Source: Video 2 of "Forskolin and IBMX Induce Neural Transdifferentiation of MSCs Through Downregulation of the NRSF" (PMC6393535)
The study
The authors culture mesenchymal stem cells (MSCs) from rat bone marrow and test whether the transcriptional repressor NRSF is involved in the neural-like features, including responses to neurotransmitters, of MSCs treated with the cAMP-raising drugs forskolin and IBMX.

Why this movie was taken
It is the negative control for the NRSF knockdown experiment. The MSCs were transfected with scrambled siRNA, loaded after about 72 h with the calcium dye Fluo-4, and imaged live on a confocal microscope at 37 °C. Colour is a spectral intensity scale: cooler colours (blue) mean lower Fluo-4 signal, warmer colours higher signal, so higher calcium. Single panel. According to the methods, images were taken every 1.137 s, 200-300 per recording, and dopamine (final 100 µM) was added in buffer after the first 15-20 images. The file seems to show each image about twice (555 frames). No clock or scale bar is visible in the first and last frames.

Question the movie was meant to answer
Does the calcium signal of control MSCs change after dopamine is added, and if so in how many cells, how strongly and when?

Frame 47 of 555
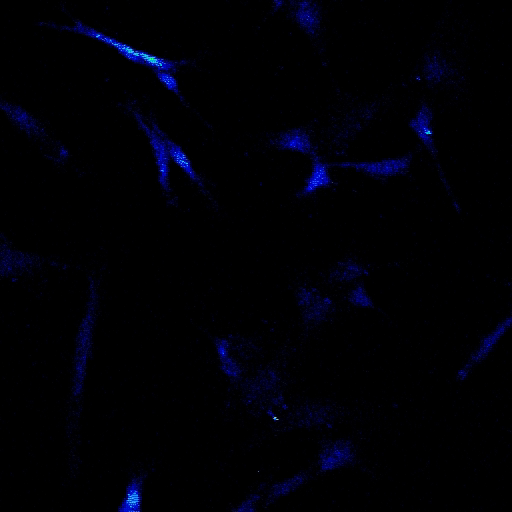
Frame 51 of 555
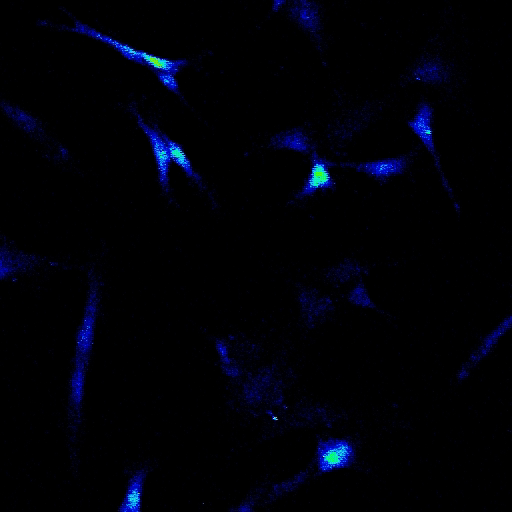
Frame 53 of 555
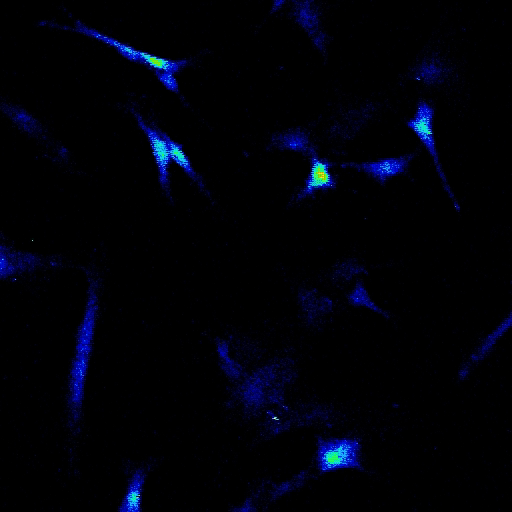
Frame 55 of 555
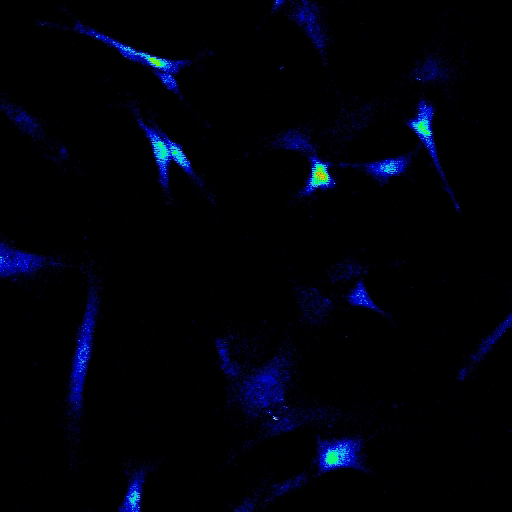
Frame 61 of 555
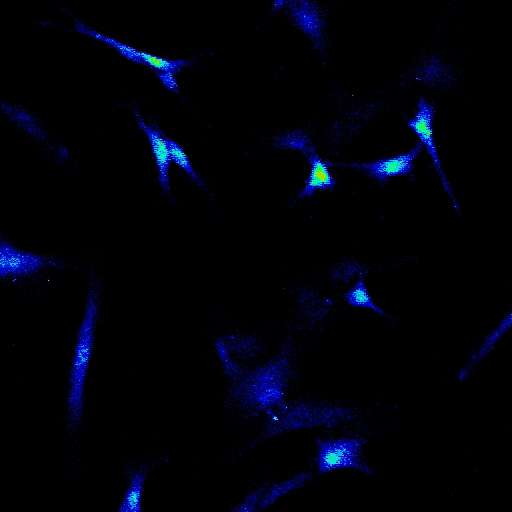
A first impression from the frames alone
Most scrambled-siRNA MSCs respond to the expected dopamine addition. By the notes' measurements, 22 of 25 cells at least double their signal, so the negative control is strongly active. If NRSF is intact, as scrambled siRNA should leave it, NRSF does not fully block this calcium response. Knockdown or cAMP-drug effects must then appear as changed fraction, size, latency or repetition. Dopamine may act through adrenergic or other receptors at 100 µM, and flow or ATP release is not excluded.

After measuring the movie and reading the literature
"Control" movie actually shows the NRSF-knockdown cells
In this one movie 24 of 27 cell regions brighten with calcium early on, but it shows the same field that the paper's Figure 5 labels as NRSF knockdown, so it is very probably not the negative control and the response is the one the paper already reports.

What could not be tested comes first: no movie has buffer alone, the addition time is not marked, and sample identity rests on published labels.

Mesenchymal stem cells loaded with Fluo-4 sit quietly for nearly 40 frames and then most brighten. In this one movie 24 of 27 regions pass the paper's 20% threshold and 23 more than double, with a median peak near fourfold. Half-rise times cluster around frame 54, a few regions follow tens of frames later, and three stay flat. Drift, background and saturation are clean, and no directional wave crosses the field. The first reader's observation is real, and its 22 of 25 agrees with my count.

The interpretation requires this to be the scrambled-siRNA control, and the evidence is against that. Figure 5A, labelled NRSF-siRNA 50 nM, shows this field cell for cell, and its t=30 panel matches frame 120, down to a late-lighting cell above cell 4. The supplement lists Video 1 as Negsi and Video 2 as NRSFsi. Only the main text cites them the other way round, so a swapped citation is the simplest reading. Trace matching is supportive but mixed: Figure 5B's cell 4 correlates at 0.997 with its counterpart and cells 1 and 2 share their secondary bumps, but cell 3's curve fits other regions better than its own, and Video 1 traces also correlate if time is rescaled.

The other movies broadly fit the correction. In Video 1, the listed control, 13 of 27 regions pass 20% and 6 double, out of step; in the NRSF-overexpression movie 6 of 44 and none. One number goes against a neat fit: 48% in Video 1 exceeds the paper's figure of under 30% for controls. It is one recording, with baseline excursions up to 1.33, so it neither confirms nor refutes the published mean.

So the claim that intact NRSF does not block the response cannot be drawn from this movie. A weaker form, that some control cells respond, is already in the text. Cause is untested: dopamine receptors, adrenergic receptors, which give calcium responses to noradrenaline in 6.9% of adipose MSCs (PMC5011778), or flow and ATP release all remain open. Timing in seconds is uncertain, because the plotted axis implies about 0.25 s per frame and Methods state 1.137 s.

Verdict: a true observation on a mis-cited movie, already plotted in the source paper. The only by-product is the label discrepancy, which matters to anyone using Video 2 as a control.

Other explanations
(a) Truly scrambled control, with both Fig. 5A and the supplement list mislabelled: about 4%. For: one sentence in the text. Against: two labels plus the 24/27 share. (b) Flow, mixing or ATP release at addition, rather than dopamine receptors, drives the rise: untested, roughly 20-25%, compatible with either label. For: near-synchronous response in 23 ROIs, no vehicle control, addition time unmarked (first rises at frame 38, whereas Methods place addition after 15-20 images). Against: 0 of 4 other movies show such a burst early, though their addition times are also unmarked and 39/44 Video 4 ROIs rise together later. (c) Dopamine on alpha-adrenergic receptors at 100 uM: plausible, untested. In PMC5011778, 6.9% of adipose MSCs respond to noradrenaline, some blocked by prazosin or atipamezole. (d) Imaging artefact: under 1%; drift, background and saturation checks clean and three ROIs in the same field stay flat.

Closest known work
PMC6393535 (source, opened): same recording and cells, reported as NRSF knockdown inducing dopamine sensitivity. Nothing biological is left as new; what remains is the video-number discrepancy between text and supplement. It also cites the group's earlier result (its ref. 10, not opened) that under 40% of uninduced MSCs respond to dopamine. PMC5011778 (opened): single-cell calcium responses of adipose MSCs to noradrenaline, 6.9% of cells; different agonist and cell source, no NRSF manipulation. PMC6942280 (opened): D1/D2 receptor mRNA in human and rat bone-marrow MSCs; no calcium imaging in the passages read. One search for an author correction found none, a limited check.

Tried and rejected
Directional wave: rejected (R2 = 0.001). Drift, saturation, background step: rejected. Duplicated or blended frames: not found in the first 20 pairs. Trace correlation as sole proof: rejected as weak. Fig. 5B curves also correlate with the best of 29 Video 1 ROIs (0.910, 0.951, 0.962, 0.977 for cells 1-4; for cell 3 that beats its own ROI), though only at 0.152-0.158 s/frame near the edge of the search range. The field match and the supplement list carry the identification. Not pursued: Video 4's late rise (39/44 ROIs, median frame 265) seems to begin just after the roughly 58 s shown in Fig. 6B if its frames are also about 0.25 s (inference); Methods list ATP as an addition and I cannot tell whether this is one.

